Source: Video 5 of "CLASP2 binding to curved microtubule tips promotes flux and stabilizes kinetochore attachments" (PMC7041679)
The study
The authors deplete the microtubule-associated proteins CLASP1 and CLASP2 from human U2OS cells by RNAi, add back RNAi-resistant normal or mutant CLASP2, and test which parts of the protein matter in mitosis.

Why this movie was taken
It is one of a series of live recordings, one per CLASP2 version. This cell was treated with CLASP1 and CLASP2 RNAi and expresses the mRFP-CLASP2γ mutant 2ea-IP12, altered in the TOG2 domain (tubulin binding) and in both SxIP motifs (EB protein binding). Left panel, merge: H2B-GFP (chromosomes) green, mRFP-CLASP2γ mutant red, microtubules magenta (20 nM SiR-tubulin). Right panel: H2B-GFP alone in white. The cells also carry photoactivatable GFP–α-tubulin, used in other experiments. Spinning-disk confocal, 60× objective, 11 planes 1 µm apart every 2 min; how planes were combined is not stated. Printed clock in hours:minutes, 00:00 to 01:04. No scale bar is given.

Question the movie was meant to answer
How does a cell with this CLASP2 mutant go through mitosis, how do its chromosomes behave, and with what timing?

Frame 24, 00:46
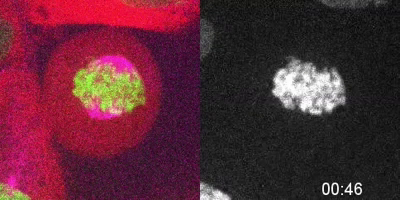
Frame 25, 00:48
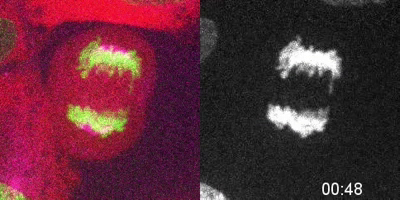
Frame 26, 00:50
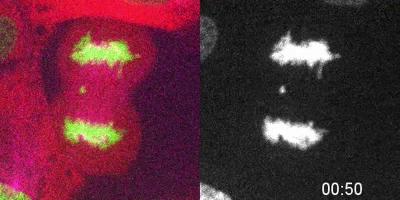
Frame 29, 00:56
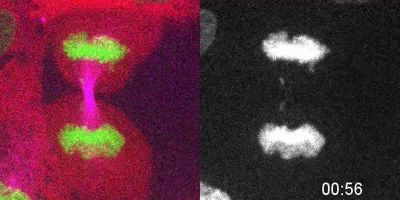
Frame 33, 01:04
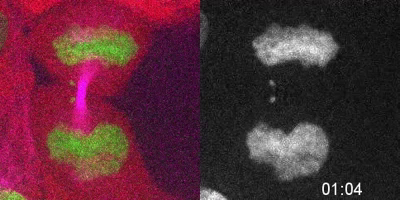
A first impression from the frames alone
Stray chromatin pieces move toward each other while the two nuclei move apart. From 00:54–00:56 to 01:04 the two H2B-GFP pieces lose about a third of their separation. The nuclei stay apart or separate slightly further, so neither nucleus is carrying its piece. 'Nearly halve' in the summary is too strong. The late SiR-tubulin bundle shortens and bends over the same minutes. Two causes compete: an undetectably thin bridge recoils, or the pieces are attached to the flanks of the bundle and ride inward as it compacts. The second cause was not considered before and needs no intact DNA thread. It would let the maturing midbody collect chromatin at the neck, near the abscission machinery.

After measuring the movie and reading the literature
Stray chromatin pieces draw together after division
In both of the two dividing cells where a pair of stray chromatin pieces could be followed beside the bridge between daughters, the pieces came closer together in the image over ten to twelve minutes while the nuclei did not close in step; what moves them is untested.

In this CLASP2-mutant cell one chromatin dot is left between the separating chromosome sets at 00:50. Two minutes later it is a streak along the division axis, and at 00:54 it is two pieces, the lower with a faint tail pointing at the upper. The simplest reading is one stretched mass that split, though a projection could hide a second piece at 00:50.

The observation holds. Separation falls from 28.4 to 16.5 px in ten minutes, far beyond tracking error. The loss is 42% from frame 28 and 27% from frame 30, once both pieces are compact, so early rounding-up explains only part. Neither nucleus carries its piece inward: the nuclear-edge gap widens from 60 to 70 px by 01:00, then narrows slightly to 66.5.

It repeats in the only other testable pair, giving 2 of 2. In Video 10 a thin bridge leaves two pieces at the ends of the midbody bundle, which close from 41.0 to 25.3 px in twelve minutes with the nuclear gap at 54 to 56 px. The other four movies opened have no such pair, so there is no negative control.

The cause is untested. The first reader's preferred addition, pieces riding a compacting bundle, fits the overall shortening in the main movie but not its timing. From 01:00 to 01:04 the bundle is nearly constant at half maximum (43 to 42 px) while the pieces close by 5.9 px; in Video 10 the bundle lengthens in the last four minutes while its pieces still close. The pieces also lie beside the axis. A recoiling link fits the dot-streak-pair history and Video 10's earlier bridge, but the thread search went against it or was inconclusive: nothing above controls in frames 31-32 or in any of seven Video 10 frames, and no clear excess over halo elsewhere. A thread without H2B would be missed. Passive movement during respreading could not be tested, and tilt in depth needs the 3D data.

The source paper names a lagging chromosome and persistent bridge and shows what appears to be this cell in Fig. 5A, but in what I read does not describe splitting or convergence. Nearest in print are tethered pairs of lagging chromatin in human cells (PMC5813243), retracting slack in chromosome bridges (PMC7347108) and tether-driven return of chromosome fragments (PMC8218814). What remains new is the measured approach of two separated pieces in telophase, in two cells of one CLASP-depletion study.

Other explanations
(1) Passive movement with cytoplasm or cortex as daughters respread and rotate, about 30%. For: both pieces shift sideways together. Not tested: the neck-notch landmark was too noisy (y 94-103). (2) Tilt in depth, about 20%. For: single projected view, bundle bends. Pure tilt needs about 55 degrees (inference). Against: nuclear gap does not shorten in step in either cell. Not testable without z. (3) Pieces on the bundle flanks carried in as it compacts, about 15%. For: the bundle shortens overall in the main movie at every threshold; in V10 it shortens by roughly a fifth at half maximum in frames 40-44 before lengthening again, so my earlier 'hardly changes' for V10 was too strong. Against: timing does not match. Main frames 31-33: bundle 43 to 42 px, pieces 22.4 to 16.5 px; frames 30-31: bundle shortens, pieces do not close. V10 frames 44-46: bundle 14.7 to 18.4 px while the pieces close 31.3 to 25.3 px. Pieces lie off axis. (4) Segmentation or shape artefact: rejected as the whole cause; early compaction of the lower streak contributes.

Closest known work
Nearest: PMC5813243 (opened, passages): lagging chromatin in 53BP1-deficient human cancer cells occurs as symmetric pairs tethered by ultrafine bridges, and live imaging shows pairs failing to disjoin. Same: paired lagging chromatin in human cells. Left as new: the measured approach of two already separated pieces in telophase. PMC7347108 (opened, passages): slack regions of chromosome bridges retract before breakage; differs in being interphase bridges joined to nuclei. PMC8218814 (opened, passages): arm fragments and chromosomes return to partners on elastic tethers in crane-fly anaphase, tethers inelastic late, which argues against a late elastic tether of that kind here. PMC4855533 (opened, passages): chromatin in the intercellular canal and abscission; no convergence in passages read. PMC2938479 (abstract only): yeast anaphase stretching and recoiling.

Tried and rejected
Duplicate frames: none. Threshold and noise: too small to matter. Carried by nuclei: rejected. First thread test looked positive to frame 30 and in frame 33 but trimmed too little of the pieces; the stricter test is inconclusive and V10 is negative. First V10 tracking jumped to the nuclear edge in frames 39 and 41; reseeded for 40-46. My first statement that V10's bundle hardly changes compared only its two ends; corrected with a check. Neck-notch landmark too noisy to test flow.

